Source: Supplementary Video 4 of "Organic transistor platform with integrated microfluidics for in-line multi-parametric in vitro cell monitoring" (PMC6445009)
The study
The authors build a microfluidic channel with planar, optically transparent organic electrochemical transistors in its floor, grow kidney epithelial cells (MDCK II, canine) in it, and follow the living layer by microscopy and electrical impedance together.

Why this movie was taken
It is the toxicity-testing demonstration. MDCK II-pLifeAct cells (LifeAct-TagRFP, labels F-actin; shown here in cyan) were grown to confluence for 3 days under slow flow. Medium with 2 µg/ml cytochalasin D, a fungal metabolite that interferes with actin polymerisation, was let in and left without flow for about 20 min; drug-free medium was then perfused. Single fluorescence panel, after a title card. The transistor channel in this experiment is 200 × 200 µm; the black areas at left and right are probably its opaque gold contacts, as in another figure of the paper. A clock in minutes is printed (last frame 91 min); the frame interval is not stated. Scale bar 20 µm.

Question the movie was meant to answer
Does the F-actin signal in the cell layer change in amount or distribution during drug exposure and after the medium is replaced, and if so when and where?

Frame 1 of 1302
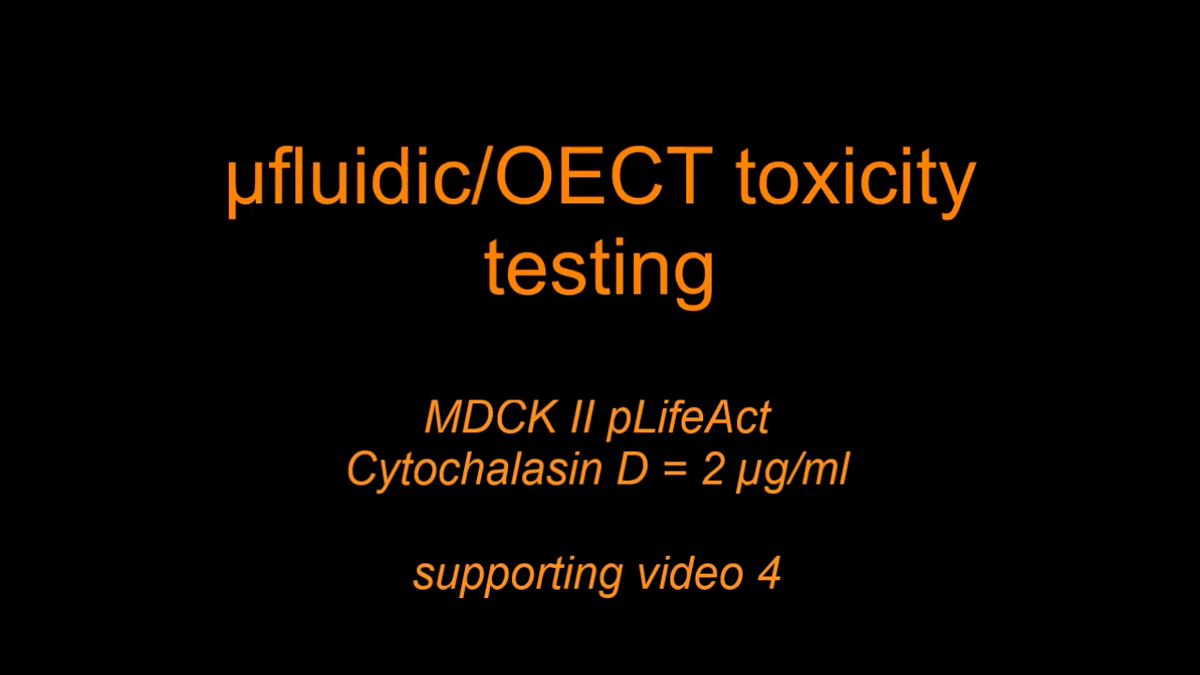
MDCK II cells are kidney tubule epithelial cells that, once confluent, form a polarised sheet whose barrier depends on actin. In such layers, a contractile F-actin belt lines each cell's apical border and is coupled to adherens and tight junctions; further filaments support the apical microvilli, the lateral cortex and the basal stress fibres. These filaments turn over constantly, adding subunits mainly at their barbed ends, so the belt persists only while assembly keeps pace with loss. Junctions held under this tension seal the paths between cells, and that seal is what the transistor beneath them senses as impedance to ion flow.

Cytochalasin D caps barbed ends. At 5 µM, close to the 2 µg/ml (about 4 µM) used here, it perforates the actin belt of MDCK II cells and their electrical resistance collapses after a short delay (PMC7192940). Myosin probably gathers the fragments into clumps. Its binding is reversible, so washing it out asks whether the cells can rebuild the network. LifeAct-TagRFP reports where filaments lie, but LifeAct also binds actin monomers, which adds haze (PMC7717565), and a brighter spot could mean gathered filaments rather than new polymer.

This frame is only the title card, naming the cells, drug and dose. It shows no cells, so the layer's starting state, including whether its actin belts are intact, remains to be seen.

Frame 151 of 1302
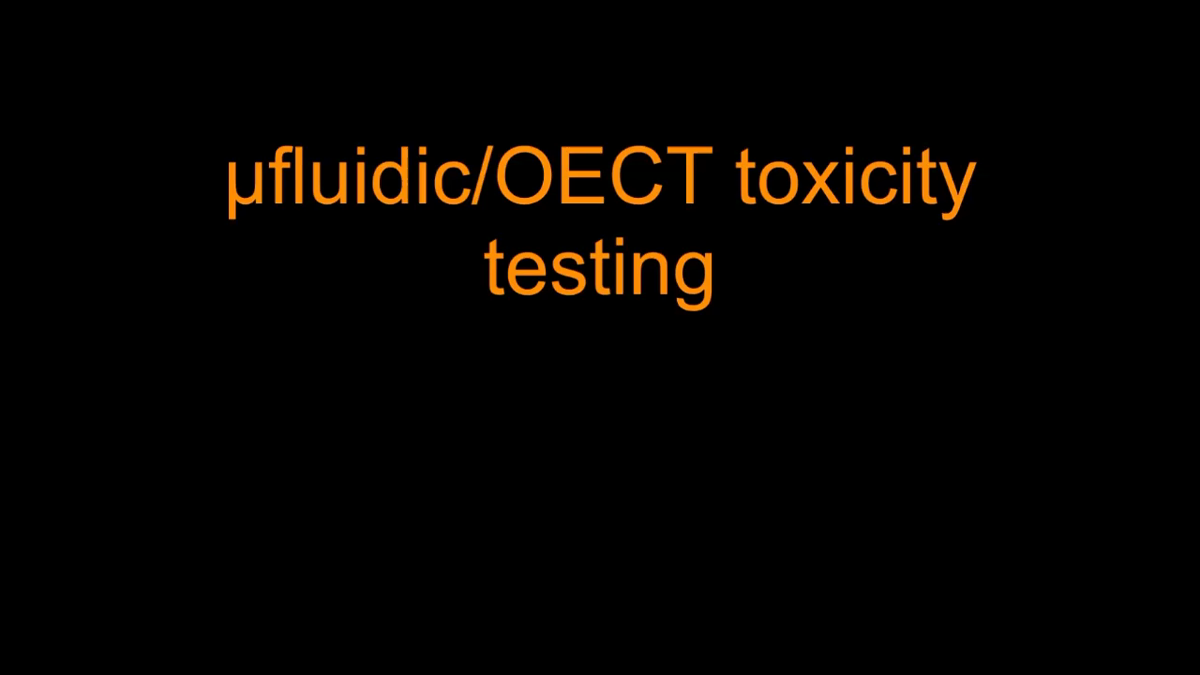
The MDCK II layer has still not been shown: the movie remains on its title card, whose lower lines have dropped away, so nothing can be read about its F-actin or its junctions. The printed experimental clock has not appeared either, so these frames cannot be counted as time in the drug. The first view of the cells will have to serve as the baseline. A continuous LifeAct-TagRFP outline around each cell would suggest that the junctional belts are intact, whereas scattered bright clumps would suggest that cytochalasin D was already acting.

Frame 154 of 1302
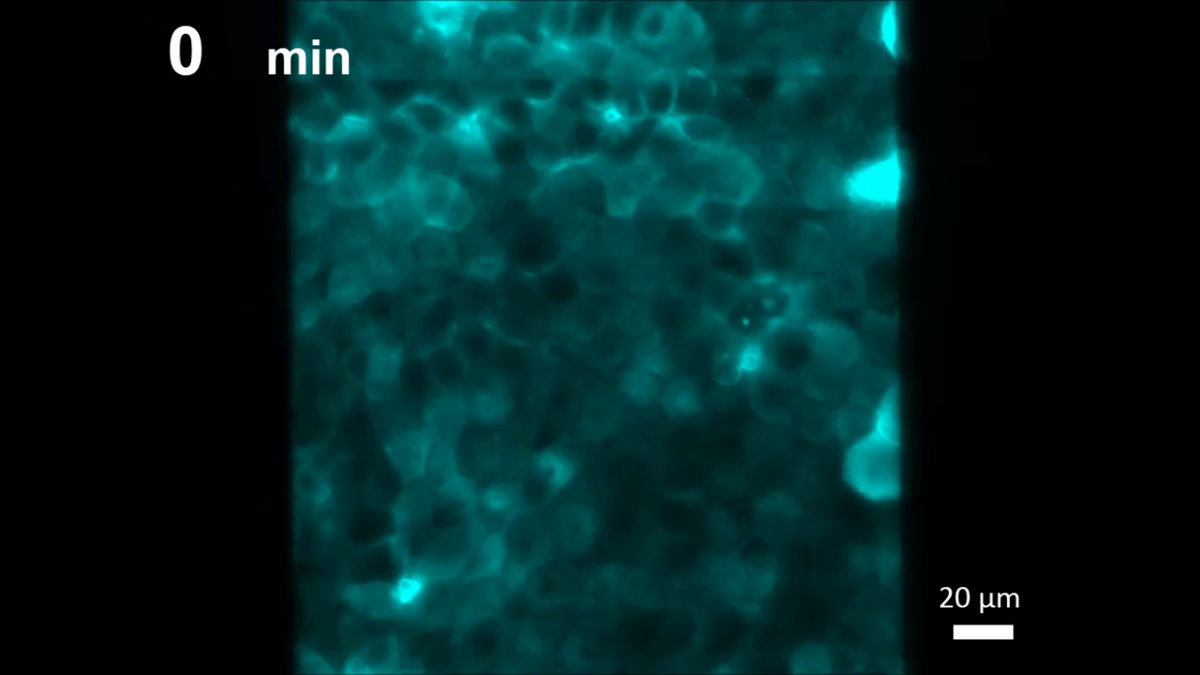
The MDCK II cells form a closely packed sheet across the transistor window, with no obvious gap, as expected after three days' growth. This is the 0 min baseline, though the clock does not say whether drug has already arrived. LifeAct-TagRFP outlines many cells, most clearly toward the upper part of the layer, where cortical actin of neighbours meets. Elsewhere the outlines are faint over a diffuse haze, probably because unbound reporter fills the cytoplasm and light from other depths blurs in. Round dark areas could be nuclei or weakly expressing cells.

A few cells beside the right contact are far brighter than the rest, more likely from uneven reporter expression or rounding up than from extra F-actin. A handful of compact bright spots also already exist, so my earlier test was too simple: a few clumps need not mean drug action. Cytochalasin D's effect should instead appear as new foci and fading outlines in many cells.

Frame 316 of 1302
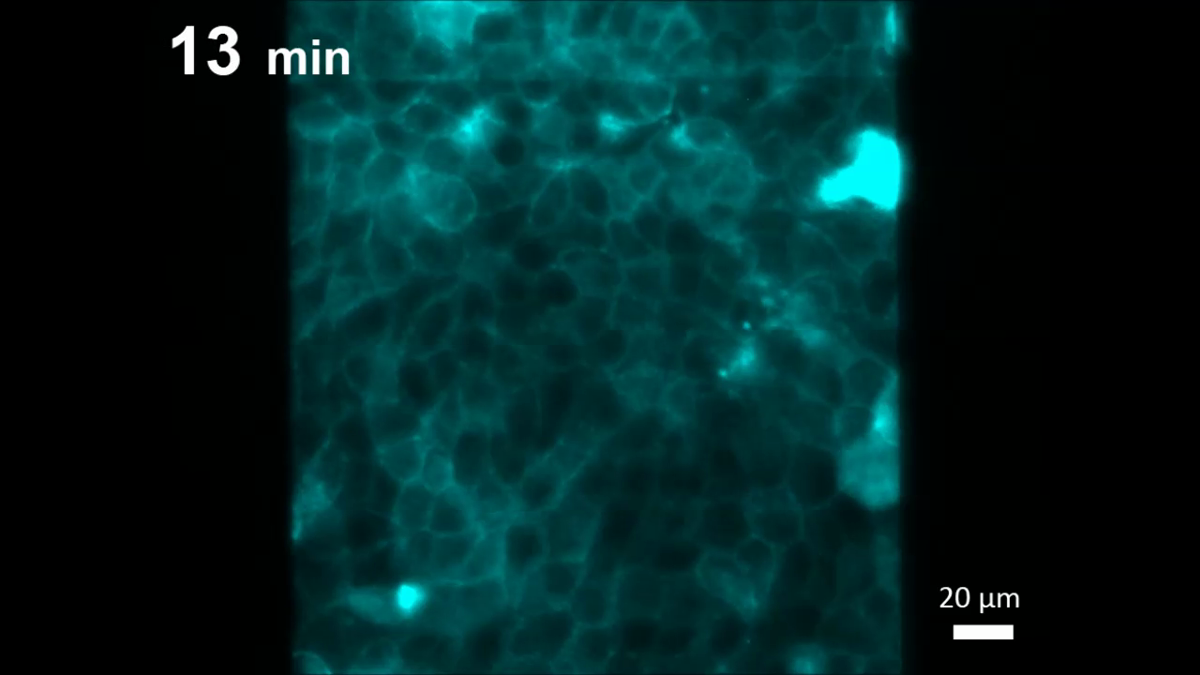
The MDCK II sheet stays closed overall, and its cortical actin outlines become easier to see instead of fading. From about 6 min, fine LifeAct-TagRFP borders emerge across the middle and lower layer, while the rounded, hazy cell profiles recede. F-actin may be shifting to the cell borders, or the cells may be flattening. However, a slow focal shift from domed cell tops to their lateral contacts would look the same, so this is not proof of new polymer. My baseline's faint outlines therefore did not show weak belts.

Widespread clumping has not begun. A local change appears in the cell group right of centre, where hazy rims break into several small foci by 13 min, possibly an early cytochalasin effect or cells already damaged. The brightest cell beside the contact extends roughly 20 µm by 4 min, then partly retracts. Such speed suggests a loosely attached cell shifting or blebbing more than ordinary crawling.

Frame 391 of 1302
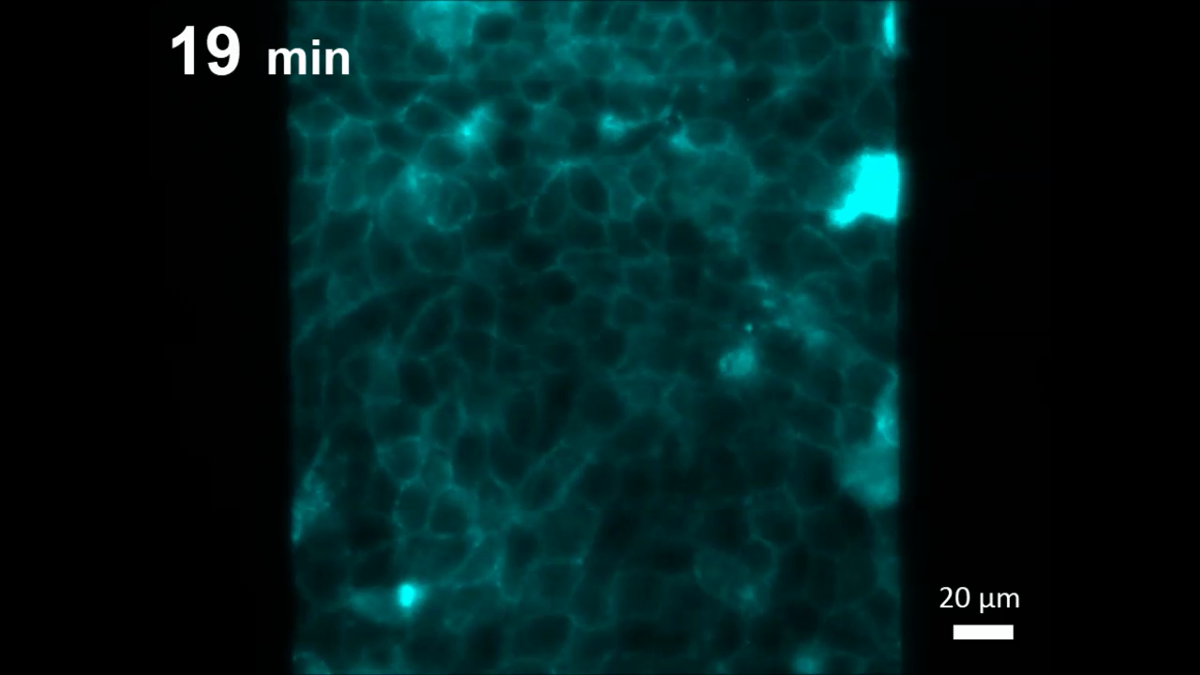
The MDCK II cells still keep a connected cortical actin network, so barbed-end capping, if it has begun, has not yet broken the belts visibly. From 13 to 19 min the LifeAct-TagRFP borders become gradually sharper, especially in the upper left, and more cells can be traced as closed polygons. The edge of the left contact sharpens as well, so slow refocusing probably explains much of this, although actin may also be gathering at contacts. From about 15 min a row of small beads lies along one side of a lower-left cell, not only at its corners. This could be early clumping of filaments, or existing clumps coming into focus.

In other MDCK II cultures, cytochalasin D leads to net actin loss within several minutes (PMC7192940), so probably little drug has acted on most of these cells yet, or the clock started before it arrived.

The foci right of centre have softened without spreading, and the lower one has become a small ring-like body, which weakens my suggestion of an early drug effect there and favours an already damaged or rounded cell. The brightest cell keeps withdrawing its extension while shifting along the contact by roughly 1 µm/min, slow enough for active movement.

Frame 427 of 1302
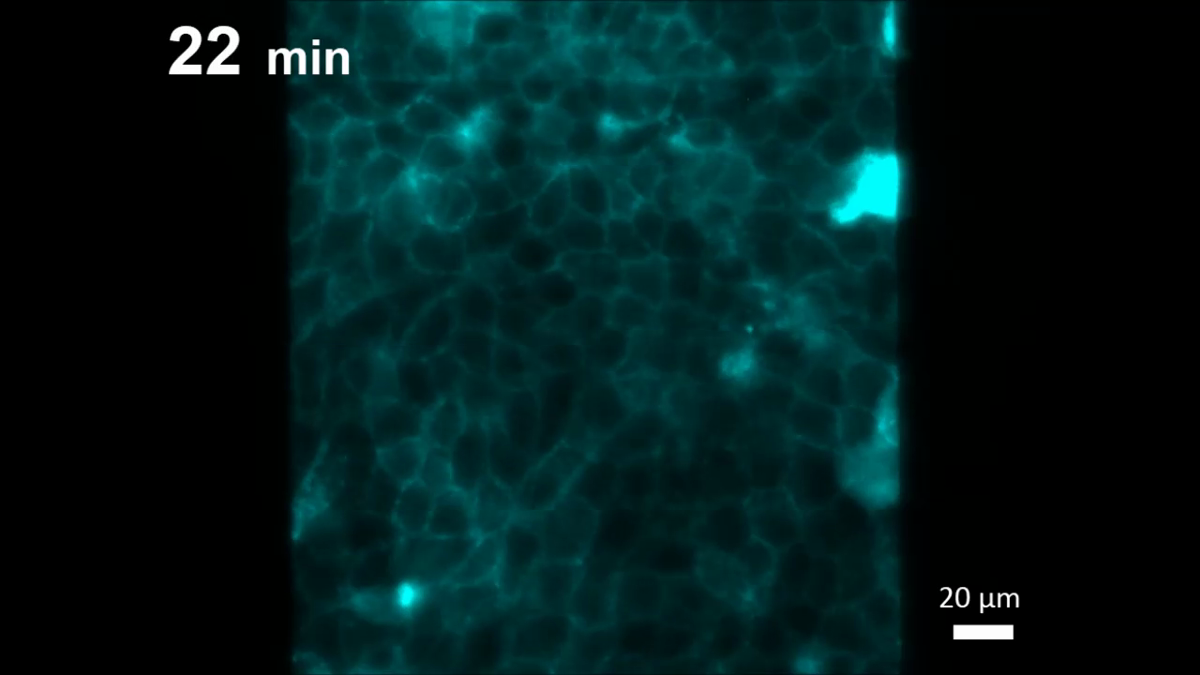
The MDCK II layer holds its shape over these three minutes: neighbours keep the same contacts, and the LifeAct-TagRFP borders stay connected across the sheet. Because filaments normally turn over within minutes, steady outlines suggest that assembly and loss still balance in most cells, although this reporter cannot show turnover directly.

A few cells are less even. The bead row on the lower-left cell is more distinct, and the outline of a rounded upper-left cell is broken into brighter and dimmer segments. These could be the first cells in which F-actin is clumping, or cells that were irregular already and are only now in sharp focus.

By 22 min, the clock has passed the roughly 20 min planned for static exposure. If it started when drug reached the cells, the response so far is slow and patchy; if not, the recording includes a drug-free lead-in. These frames cannot decide between the two.

The brightest cell has almost stopped shifting along the contact, and the foci right of centre remain local, which fits a few unusual cells better than a response of the whole layer.

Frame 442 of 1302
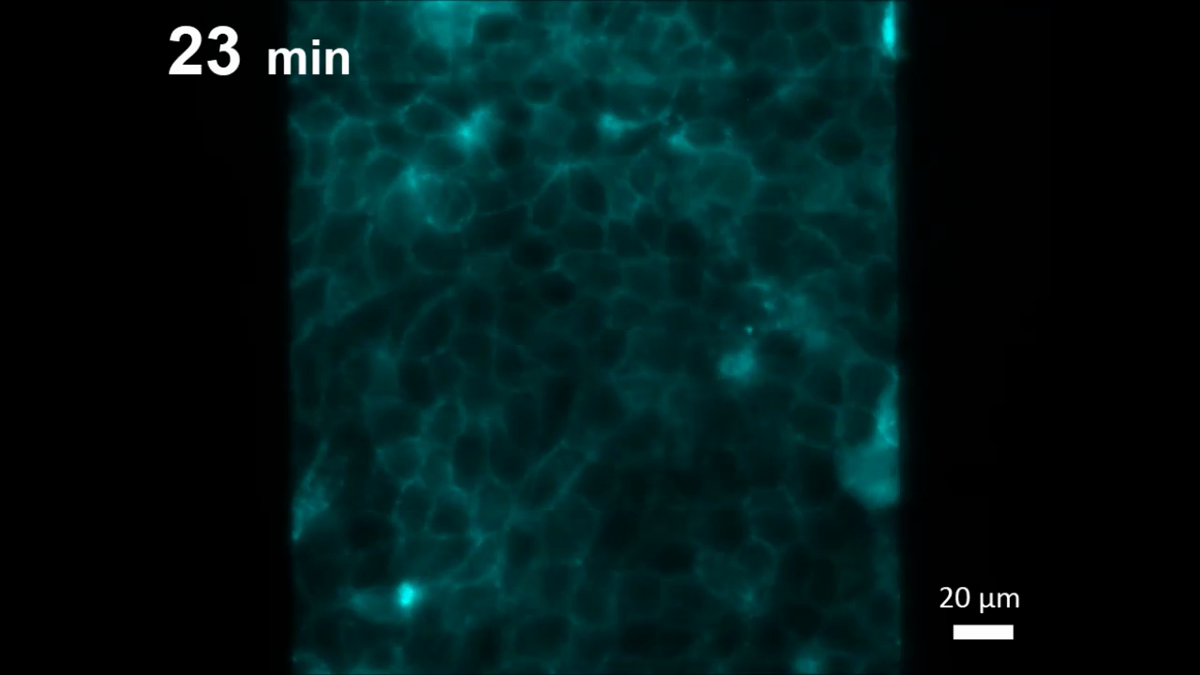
The brightest cell leaves the view between 22 and 23 min, and the place it occupied shows a closed MDCK II sheet with dim cell profiles and faint LifeAct-TagRFP borders, not a hole. It was therefore probably lying on top of the monolayer, as a shed or loosely attached cell, rather than forming part of the barrier. This supports my early suggestion of loose attachment, so its slow shift along the contact need not have been active crawling.

Such an abrupt exit after minutes of slow drift suggests a push from moving fluid. That could be the inflow of drug medium. It could equally be flow restarting after about 20 min of static exposure, if the drug was already in the channel near 0 min. Lysis, or slipping out of sight over the opaque contact, could also explain it.

The rest of the layer keeps its contacts. Borders look at most slightly softer, within focus variation, and the foci right of centre have not spread. Whichever fluid arrived, most F-actin belts are still continuous, and the coming minutes are the ones to compare with this state.

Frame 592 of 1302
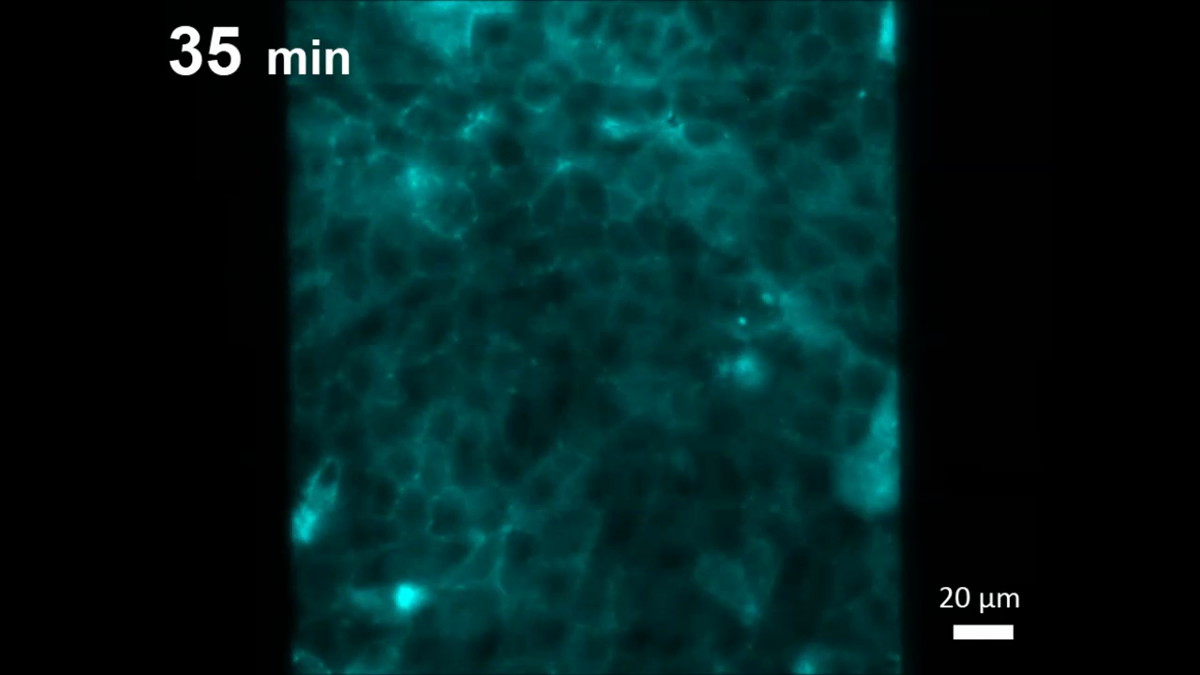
The cortical actin network of the MDCK II layer begins to break up, the first change here that looks like cytochalasin D acting on many cells. From about 26 min the LifeAct-TagRFP borders fade and lose continuity, most clearly across the middle of the sheet. Small foci on the remaining outlines are most prominent at 27 to 30 min, spreading beyond the lower-left cell and the rounded upper-left outline that were already beaded. Defocus alone would blur dots as well as lines, so sharp beads on fading borders favour real rearrangement. With barbed ends capped, filaments are probably severed or lost faster than replaced, and myosin may pull the remnants into clumps.

Signal rises by about a third over the whole field between 24 and 35 min, in dim and bright cells alike. Reporter released from lost filaments could add haze, but such an even gain in total light suggests that illumination, exposure or display also changed.

The bright cell at the left contact condenses around dark spaces and brightens more than its surroundings, probably contracting. The sheet shows no holes, but junctions could already leak. A response within minutes of the 22 to 23 min disturbance fits drug entry then, yet the earlier beads leave room for a delayed response to drug already present.

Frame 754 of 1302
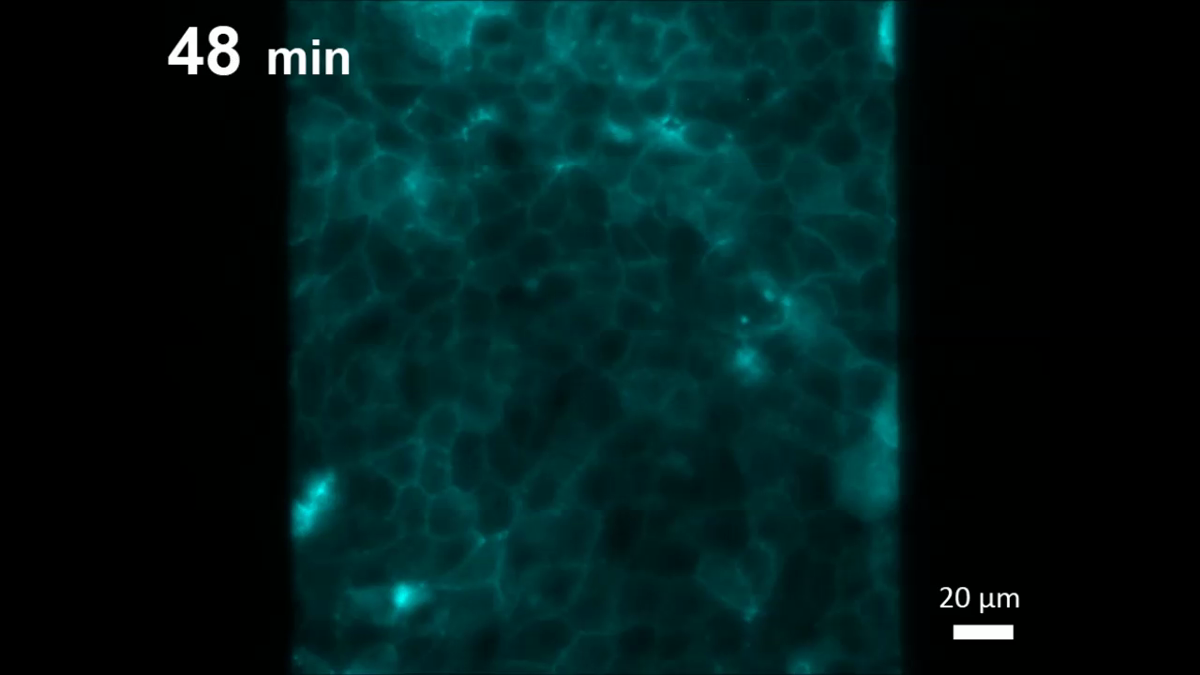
The MDCK II layer begins to regain continuous cortical actin outlines, which suggests that assembly at the cell contacts is catching up with loss. Beads still interrupt the LifeAct-TagRFP borders at 35 to 37 min. From about 39 to 41 min the borders join into thin, straighter lines, first clear in the lower-left group, and by 48 min closed polygons can be traced in much of the upper and left sheet. Recovery is only partial: border contrast has regained a little over a third of what it lost after 22 min, and outlines through the middle and lower right remain hard to follow. As cytochalasin D leaves barbed ends, subunits can add again, and junctions that stayed joined could guide rebuilding without new contacts.

If drug entered at 22 to 23 min, washout would fall near 42 to 43 min, slightly after recovery starts. If instead flow restarted for washout at 22 to 23 min, recovery follows it by more than ten minutes. The frames do not choose between these.

Signal falls by about a sixth, in proportion everywhere, so it says little about reporter rebinding filaments; bleaching or changed illumination would do the same.

Some upper clumps and the foci right of centre persist. The bright cell at the left contact loses its dark spaces by 41 min and stays compact, perhaps still contracted.

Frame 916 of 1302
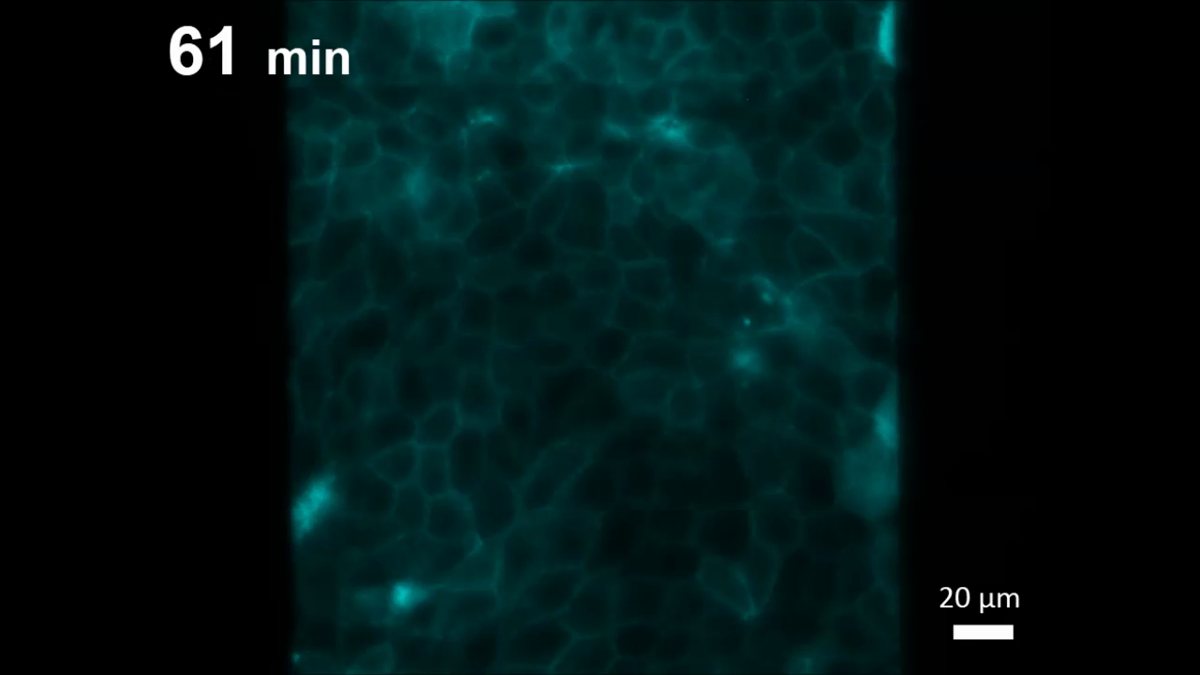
The MDCK II layer goes on rebuilding its cortical actin, now more slowly and more evenly. Little changes until about 54 min. From 56 to 61 min, smooth LifeAct-TagRFP borders close into polygons through the middle and lower right, where outlines had been hardest to follow. Cells whose positions can be followed keep the same neighbours, so the sheet is repairing existing contacts rather than rearranging, probably because cadherin junctions held while their actin was disrupted.

The beads on a lower-left border fade by about 56 min, and the upper clumps shrink or soften, perhaps as their filaments disassemble and feed subunits back to the belts. Because the compact cell at the left contact blurs while borders sharpen, a small focal shift may contribute. The foci right of centre persist, as expected of damaged cells.

Signal declines by about a quarter, in proportion in dim and bright cells. Bleaching would do this, but the field-wide brightening before 36 min cannot be bleaching, so illumination or display also varies and total signal is a poor measure of F-actin here. Restored outlines do not show that the barrier has resealed.

